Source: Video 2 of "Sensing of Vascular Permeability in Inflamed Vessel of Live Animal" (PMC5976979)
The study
The authors surgically expose the cremaster muscle of living, anaesthetised mice, apply drops of the bacterial chemoattractant fMLP (1 µM) to inflame it, and use two-photon intravital microscopy to examine the barrier function of its venules together with neutrophil behaviour.

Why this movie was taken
It follows a blood vessel in fMLP-treated muscle, so that different sites along the same vessel can be compared. The mouse is LysM-GFP (GFP/+): neutrophils are green. Texas Red dextran (70 kDa), injected intravenously, labels the blood plasma red. Second harmonic signal was assigned to blue. The paper does not identify the separate red objects outside the vessels. Single panel; the printed clock runs from 0 to 1 h over 121 frames, about 30 s apart. Scale bar 30 µm. The animal is alive, so tissue movement can shift the picture and briefly alter the red intensity.

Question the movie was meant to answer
How are the dextran and the neutrophils distributed inside and outside the vessel over time, and does this differ between sites along it?

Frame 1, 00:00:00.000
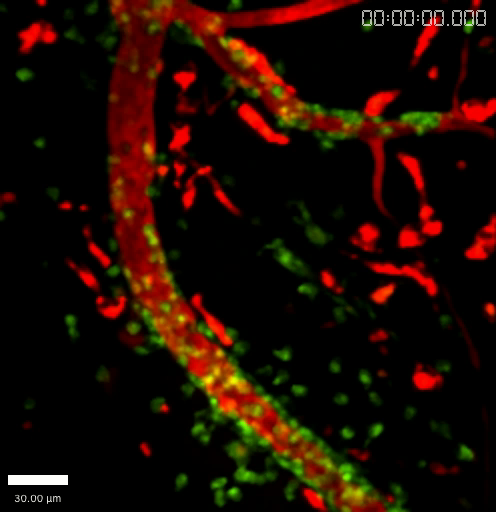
This is a branching venule in living cremaster muscle, with 70 kDa Texas Red dextran marking plasma and LysM-driven GFP marking neutrophils. Venular endothelium normally holds most large plasma molecules in the lumen. In inflammation it captures neutrophils, which roll, adhere, crawl and cross the endothelium, pericytes and basement membrane into tissue. fMLP drives this by activating neutrophils through formyl-peptide receptors. The movie asks whether neutrophil exit and dextran leak go together, and whether sites along one vessel differ.

Recruitment is already well advanced and uneven. Neutrophils crowd the lower half of the main venule and sheathe part of the narrower side branch, while the upper main segment carries only scattered cells and the smooth branch at the top almost none. Many neutrophils already lie in the tissue beside the crowded lower segment, suggesting earlier emigration there, though in this view cells overlapping the vessel could be inside, within or outside its wall. Dextran still outlines the lumen and the interstitium shows no diffuse haze, so no gross leak is evident. The compact, intensely dextran-coloured bodies outside are unidentified; they may be perivascular macrophages that took up tracer. The dimmer, branched GFP cells between the vessels may be macrophages or monocytes, since LysM is not strictly neutrophil-specific.

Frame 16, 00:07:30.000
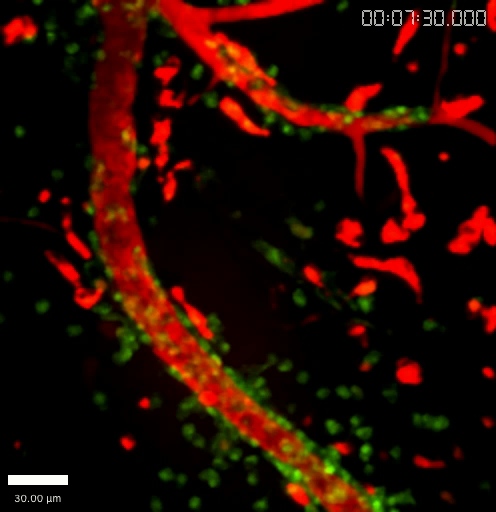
Neutrophils keep redistributing around the inflamed segments, and the first hint of plasma escape may be appearing. On the side branch, the dense neutrophil cluster near its far end loosens into a thinner, more spread row, as expected if adherent cells crawl apart or leave; its individual exits cannot be followed. Beside the bend of the main venule, more neutrophils gather just outside the wall, while the upper segment stays sparse, so the site difference persists.

By 7:30 a very faint dextran haze lies in the tissue inside the bend, with the lumen still sharply outlined. This could be early leak through loosened endothelial junctions, but dextran signal dipped at about 2:30 and then rose in the vessels, so shifting focus or brightness could contribute; later frames must show it growing. The branched GFP cells between the vessels hold their positions, and one looks more dextran-tinged, weakly favouring resident macrophages.

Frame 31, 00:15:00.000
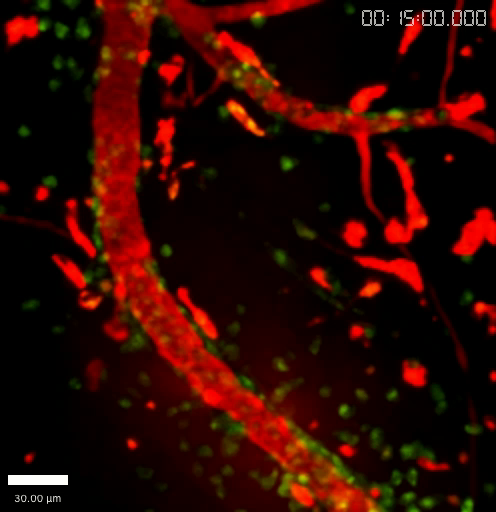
The lower main venule is now probably leaking plasma. The faint dextran haze has become clearer since about 11 min and is strongest beside the lower segment, spreading into tissue on both sides. The upper segment and side branch lack a comparable halo, so a general rise in brightness is unlikely, which strengthens the earlier tentative reading. Probably some endothelial junctions there have opened; the lumen stays bright because flow resupplies tracer. The leak coincides with the stretch that began neutrophil-rich, but that does not show that transmigration caused it.

That stretch is meanwhile losing its neutrophil sheath: GFP over it falls by about half from 7:30, while tissue cells beside it dim only slightly and hardly change in number. The cells may have detached, crawled on or left the imaged depth, since newly visible capillaries suggest a focus shift; no matching wave into the tissue is seen. Outside the upper segment, tissue neutrophils have about doubled since the start without a dextran halo. Beside the side branch, one neutrophil moves away past an elongated dextran-rich body into the tissue without a visible plume. That body gains GFP overlap, perhaps from neutrophil contact with a perivascular macrophage.

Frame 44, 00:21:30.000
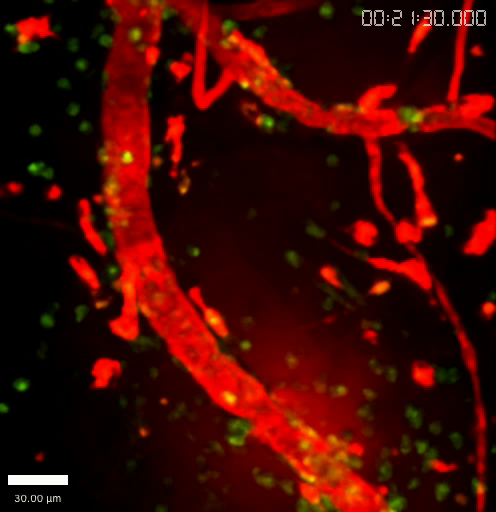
The lower main venule is now leaking strongly, from what looks like a focal site. The haze beside it waxes and wanes until about 20:30, then within a minute becomes a bright dextran cloud against the inner wall, fading into the tissue. The upper segment and side branch show no comparable cloud, and lumen brightness barely changes over that last minute, so tracer is probably escaping locally through opened endothelial junctions. Because 70 kDa dextran should disperse quickly, a persistent cloud would need continuing supply. Leak is now clearly asymmetric, weaker across the vessel.

This surge comes when few neutrophils overlap the venule: GFP over its lower part is down to about a third of its starting level, and the densest remaining group lies slightly further along than the cloud. Local leak therefore does not follow local neutrophil build-up here, although a depth shift may hide some wall cells. Between the bend and the cloud, a GFP-bright cell overlapping the vessel stays put from 19:30, consistent with firm adhesion. The dextran-rich body near the side branch dims while a neutrophil sits beside it, but sharper capillaries indicate a focus shift, so tracer loss cannot be inferred.

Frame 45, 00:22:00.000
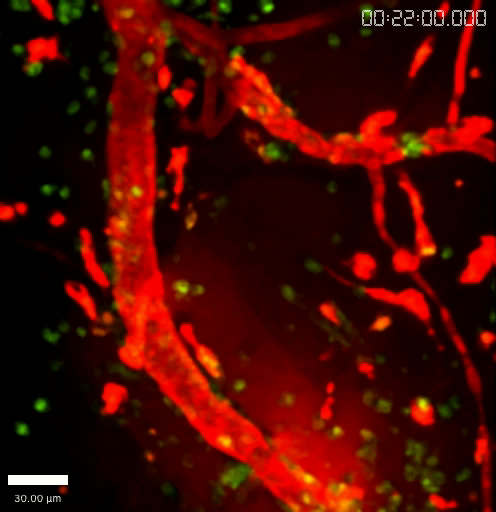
The leak at the lower main venule persists and its dextran is probably spreading through the interstitium. Even after following the tissue's displacement, the cloud stays beside the same stretch of inner wall and looks brighter, and a fainter haze now reaches back along that wall to the bend, where tissue was nearly dark 30 s ago. In tissue, 70 kDa dextran can diffuse tens of micrometres in that time, so one leaky site could supply this haze, although a second, weaker site at the bend is possible. The capillary loop near the upper junction dims sharply as the tissue shifts, so a depth change may contribute to the apparent spread.

Neutrophils do not surge with the plasma. The clump overlapping the side branch holds its place without a comparable dextran cloud, consistent with adhesion or wall retention without gross leak. Two GFP cells beside the bend and one over a dextran-rich body stand out more, but arrival cannot be separated from refocusing.

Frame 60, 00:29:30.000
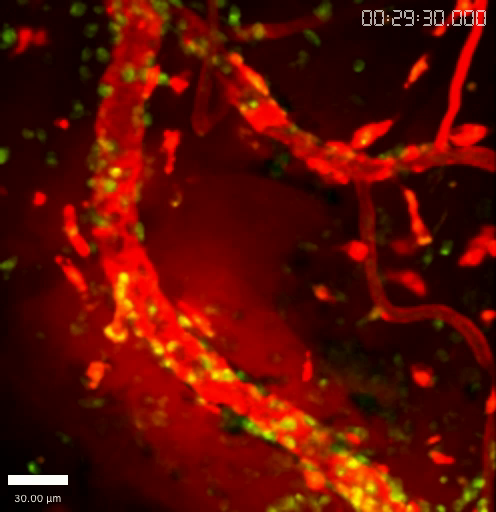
The side branch now leaks too, while the lower main venule's leak becomes broader and two-sided. On the side branch's outer wall, near the base of a short dextran-rich body, haze rises to 23:00 and again to a brief peak at 25:30, falling to about half its strength within roughly 35 µm of the wall. It then subsides by 29:30. This gradient suggests a weak, transient local escape, dimmer than the main venule's cloud. That compact cloud on the main venule's inner wall had largely faded by 23:00: escape may have slowed while dextran dispersed, or the plume left the imaged depth. Apart from a small burst at 24:30, haze there stayed modest until about 28:00; by 29:30 it fills the tissue inside the bend and along the outer wall. Several junctional sites have probably opened.

From 24:30, GFP-bright neutrophils repopulate the thinned lower venule, then increasingly the upper segment, narrowing the contrast in neutrophil number. This suggests fresh adhesion, and it precedes the broad haze. However, the capillary's changed course and the fading dextran-rich bodies beside it show a depth shift, which could expose more wall-associated cells. The side-branch clump spreads into a row along the vessel, consistent with crawling.

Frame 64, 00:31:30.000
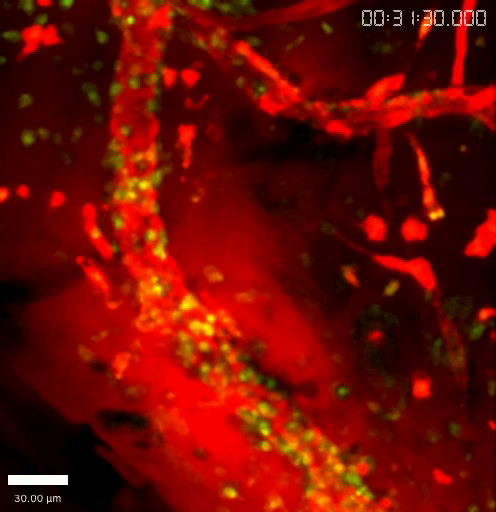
The barrier of the lower main venule now fails on a larger scale, and the tissue beside it fills with plasma. After the depth shift at 30:00, a bright dextran cloud forms along the inner wall by 30:30. The outer side then brightens even faster, and by 31:30 its dextran is as bright as the lumen or brighter, so the vessel outline is partly lost. The sequential rise on both walls suggests that several endothelial gaps are open and that escape outpaces dispersal. Sharp dark margins in the outer cloud probably mark muscle fibres or tissue planes that exclude or confine tracer, though depth could contribute.

Neutrophils still crowd this stretch of vessel without an obvious mass exit into the dextran-filled tissue, so plasma is spreading faster than cells. The upper segment also carries many neutrophils but has much less haze, so neutrophil presence alone does not predict leak. The side branch has only a small halo, starting to build again on its outer wall by 31:30, although few of its neutrophils remain in view after the depth shift. A GFP-bright spot stays at one end of an elongated dextran-rich body below the side branch, consistent with stable contact or a double-labelled cell.

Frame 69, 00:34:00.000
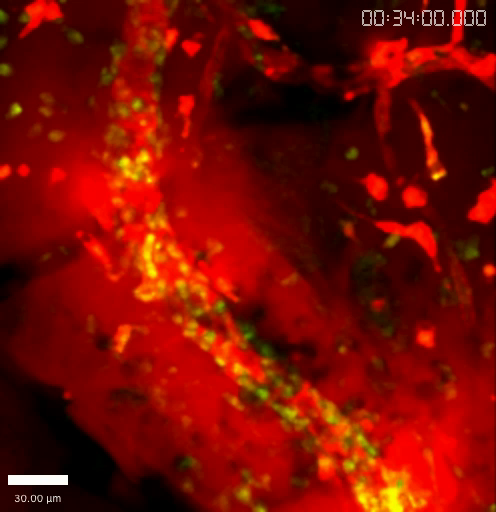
Leak along the main venule now comes in local bursts, with active sites changing within a minute or so. The inner-wall cloud fades first. The outer cloud stays intense to about 33:00, then by 33:30 flattens into an even haze, as expected if escape slows and dextran disperses. By 33:30 a new cloud is building at the lowest visible stretch, and by 34:00 another has appeared abruptly on the outer side just above the bend, while the inner tissue at the bend brightens again. Endothelial gaps may be opening and resealing separately, though tissue movement and a depth change could alter which plumes are seen.

Both new clouds lie beside dense neutrophil clusters, a closer match than before, but the cluster above the bend was there before its plume, and other crowded stretches have no fresh cloud. Neutrophil crowding may therefore favour leak without being sufficient. The side branch's small outer halo strengthens until 32:30, supporting weak local leak there. From 33:00 the stretch of that branch before its capillary dims almost out of view, so leak there can no longer be judged. Its neighbouring GFP-bright spot keeps its stable contact.

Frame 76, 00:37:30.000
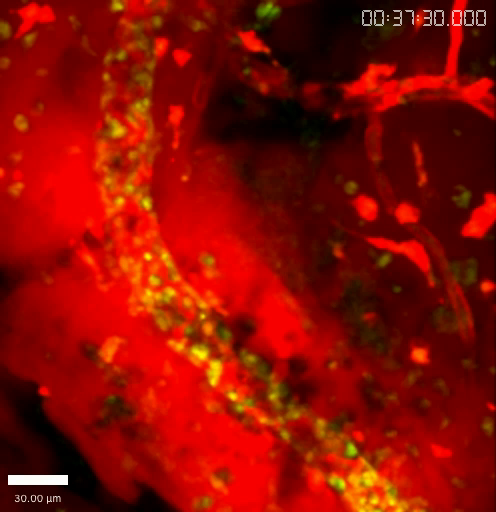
Plasma leak from the main venule re-intensifies and merges into broad fields. The cloud at the lowest stretch fades within 30 s, but the outer cloud above the bend persists and enlarges, implying continued escape there. From 36:00 dextran builds along the outer lower wall, and by 36:30 it brightens inside the bend too. By 37:30 tissue on both sides outshines much of the vessel. Part of the inner maximum now lies away from the wall, so tracer is probably spreading and pooling between tissue structures. Dark cell-sized gaps within it probably mark cells excluding dextran.

Neutrophils now line the upper segment down to the bend almost continuously, without a matching mass exit; by taking up space there, they may contribute to the vessel's mottled dextran signal. The part of the side branch still in view has no comparable plume; the stretch nearer the junction stays too dim to judge. Beside it, the GFP-bright spot on the elongated body fades by about 36:00 as the body thins. The stable contact I described is therefore no longer supported, although a capillary coming into view suggests a depth shift.

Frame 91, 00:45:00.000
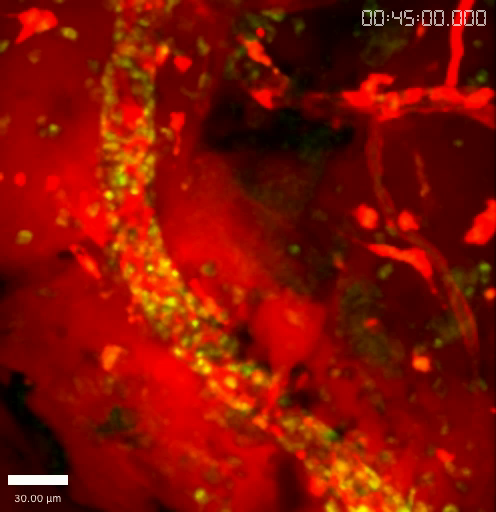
The main venule's leak surges once more, then partly subsides. Dextran fills the tissue on both sides of the bend most intensely at about 40:00, then fades quickly inside the bend by 42:30, while the outer lower wall stays bright longer. Since dextran remains bright in the lumen and the visible side branch, the fall probably reflects reduced escape plus dispersal or drainage, as expected if some endothelial gaps reseal. Residual haze shows that tracer has not cleared.

From 42:30 a sharply bounded dextran pool, about 35 µm wide, emerges beside the inner wall, close to the earlier off-wall maximum. By 45:00 a bright narrow neck joins it to the venule. The edge suggests confinement by tissue planes or entry into a damaged muscle fibre, and the neck could be a filling route or an overlying microvessel; a small depth shift could also reveal both.

Neutrophils stay packed through the main venule while the leak rises and falls, so their number does not set its moment-to-moment size. In the upper segment, bright plasma patches persist between them, so the lumen is not fully blocked. The visible side branch has no comparable plume.

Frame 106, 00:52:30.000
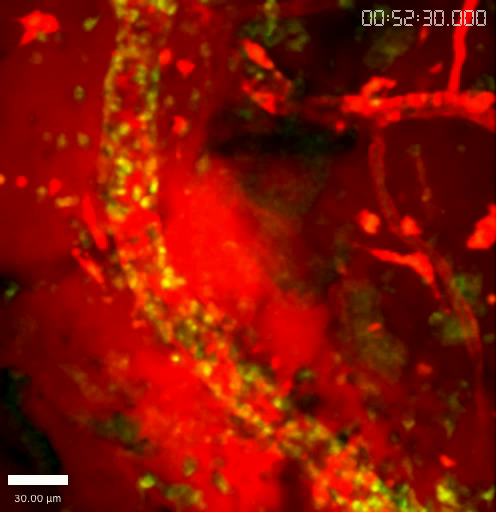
The main venule's leak pulses again, and its sites behave independently. The outer cloud above the bend is gone by 47:30, uncovering a separate elongated dextran-rich body, as expected if escape there slows and tracer disperses. Inside the bend, dextran rises to 47:30, falls back by 49:00, then surges from 51:00 into a broad sheet rivalling the lumen, and by 52:30 the outer lower tissue brightens too. The bounded pool dims to 51:00 and brightens again by 52:30 with the sheet, yet keeps its sharp far edge, so it exchanges or gains tracer while remaining confined. Tissue around the side branch stays comparatively dark.

At the bend, neutrophils no longer fill the vessel evenly: a dextran-rich stretch opens while a GFP-bright group gathers at the inner wall by 50:00, before the latest surge. By 52:30 it bulges toward the leaking tissue, perhaps an early step of exit, though no completed crossing is seen. It could mark a local opening, but the 47:30 pulse came before this group stood out. The fading orange-looking body outside the lower wall suggests a depth shift, which may contribute to the apparent rearrangement.

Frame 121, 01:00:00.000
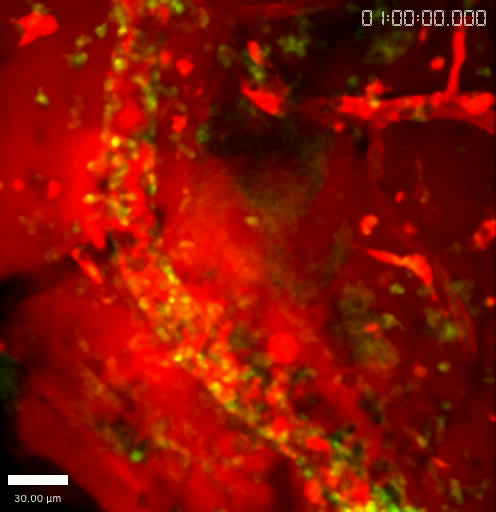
The main venule ends the hour still leaking, but the leak has moved. The broad sheet inside the bend declines only slowly to 57:30, then dims within a minute, while tissue between it and the side branch becomes roughly twice as dextran-bright, as expected if escape slows and tracer spreads. A shorter burst along the outer lower wall peaks near 56:30. By 1:00:00 a fresh dextran cloud has appeared on the outer side just above the bend, close to the 34:00 site. That stretch may be prone to repeated opening, with endothelial gaps probably resealing between bursts.

From about 55:00 neutrophils fan out from the inner wall of the lower venule: GFP 20–30 µm from the vessel axis about doubles, and elongated cells point into the dextran-filled tissue. This is probably exit, late and after much plasma has escaped, although overlap in depth prevents certainty. The group at the bend instead settles back along the vessel. Neutrophils thin in the upper segment, while a cluster overlaps the edge of the new cloud.

A compact, bright disc about 15 µm across appears where the larger pool, now dimmer, meets a dextran-filled stalk from the venule. It could be an outpouching or a microvessel seen end-on. The visible side branch has no comparable plume.

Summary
Venular endothelium normally retains most large plasma molecules. During fMLP-driven inflammation it captures neutrophils, and its junctions can loosen. At 0:00 neutrophils already crowd the lower main venule, part of the side branch and nearby tissue, while 70 kDa dextran remains sharply confined to the lumen. Over the next 20 min the neutrophil signal over the lower venule falls to about a third, yet faint haze beside it becomes convincing by 15:00, and a focal cloud forms on its inner wall by 21:30, then fades by 23:00. The side branch leaks weakly and briefly, peaking at 25:30 and again near 32:30. From 24:30 neutrophils build up again over the main venule, including its upper part. Its leak becomes two-sided by 29:30, and at 31:30 tissue dextran rivals the lumen. Escape then comes in bursts that shift between the inner wall, the outer lower wall and the outer side above the bend, with broad peaks near 37:30–40:00 and 53:00 and a fresh cloud at 1:00:00. Endothelial gaps probably open and reseal, although the junctions are not seen. Neutrophils mostly stay along the venule until about 55:00, when some fan out from its inner wall.

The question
Partly answered. Dextran is confined at 0:00, leaks focally at 21:30, and spreads broadly at 31:30 and 37:30. Sites clearly differ: the lower main venule leaks first and most, the stretch above the bend forms its own clouds from 34:00, and the side branch shows only small transient halos, though part of it is lost from view after 33:00. Neutrophils lie both along the vessels and in tissue from the start, thin over the lower venule, then accumulate along the main venule by 31:30–37:30. Crowding and leak match only roughly: the first strong cloud comes when neutrophils over the lower venule are few, side-branch clusters at 0:00 have no plume, and at 31:30 the crowded upper segment has much less haze. In other work, leak and leukocyte exit can be controlled separately (PMC11550946). Depth shifts, uncertain cell position relative to the wall and the lack of an untreated comparison prevent a causal conclusion.

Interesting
The outer side above the bend leaks at 34:00, clears by 47:30 and leaks again by 1:00:00. This could mark a stretch with weak junctions or pericyte gaps. A plume in the paper's CXCL2 movie also largely fades within about 2 min, so brief opening is not unique to this vessel. I am moderately confident in the recurrence, less in the cause. Volumetric imaging with labelled VE-cadherin and pericytes could test it.

Neutrophils pack the main venule from about 31:30, and its plasma signal turns mottled, but visible fanning into tissue begins only near 55:00. Crowding could slow flow or raise upstream pressure, promoting leak. Confidence is low, because many cells may lie within or outside the wall. Labelled red cells, an endothelial marker and neutrophil depletion would separate these possibilities.

A bounded dextran pool about 35 µm wide emerges from 42:30 and stays confined while its surroundings pulse; near the end a separate disc about 15 µm across stands at its base, on a stalk from the venule. The pool could be tracer held between tissue planes or inside a damaged muscle fibre, the disc an outpouching or a microvessel seen end-on. Confinement is fairly convincing, both identities unknown. Membrane and endothelial labelling, a cell-impermeant damage dye and z-stacks would help.

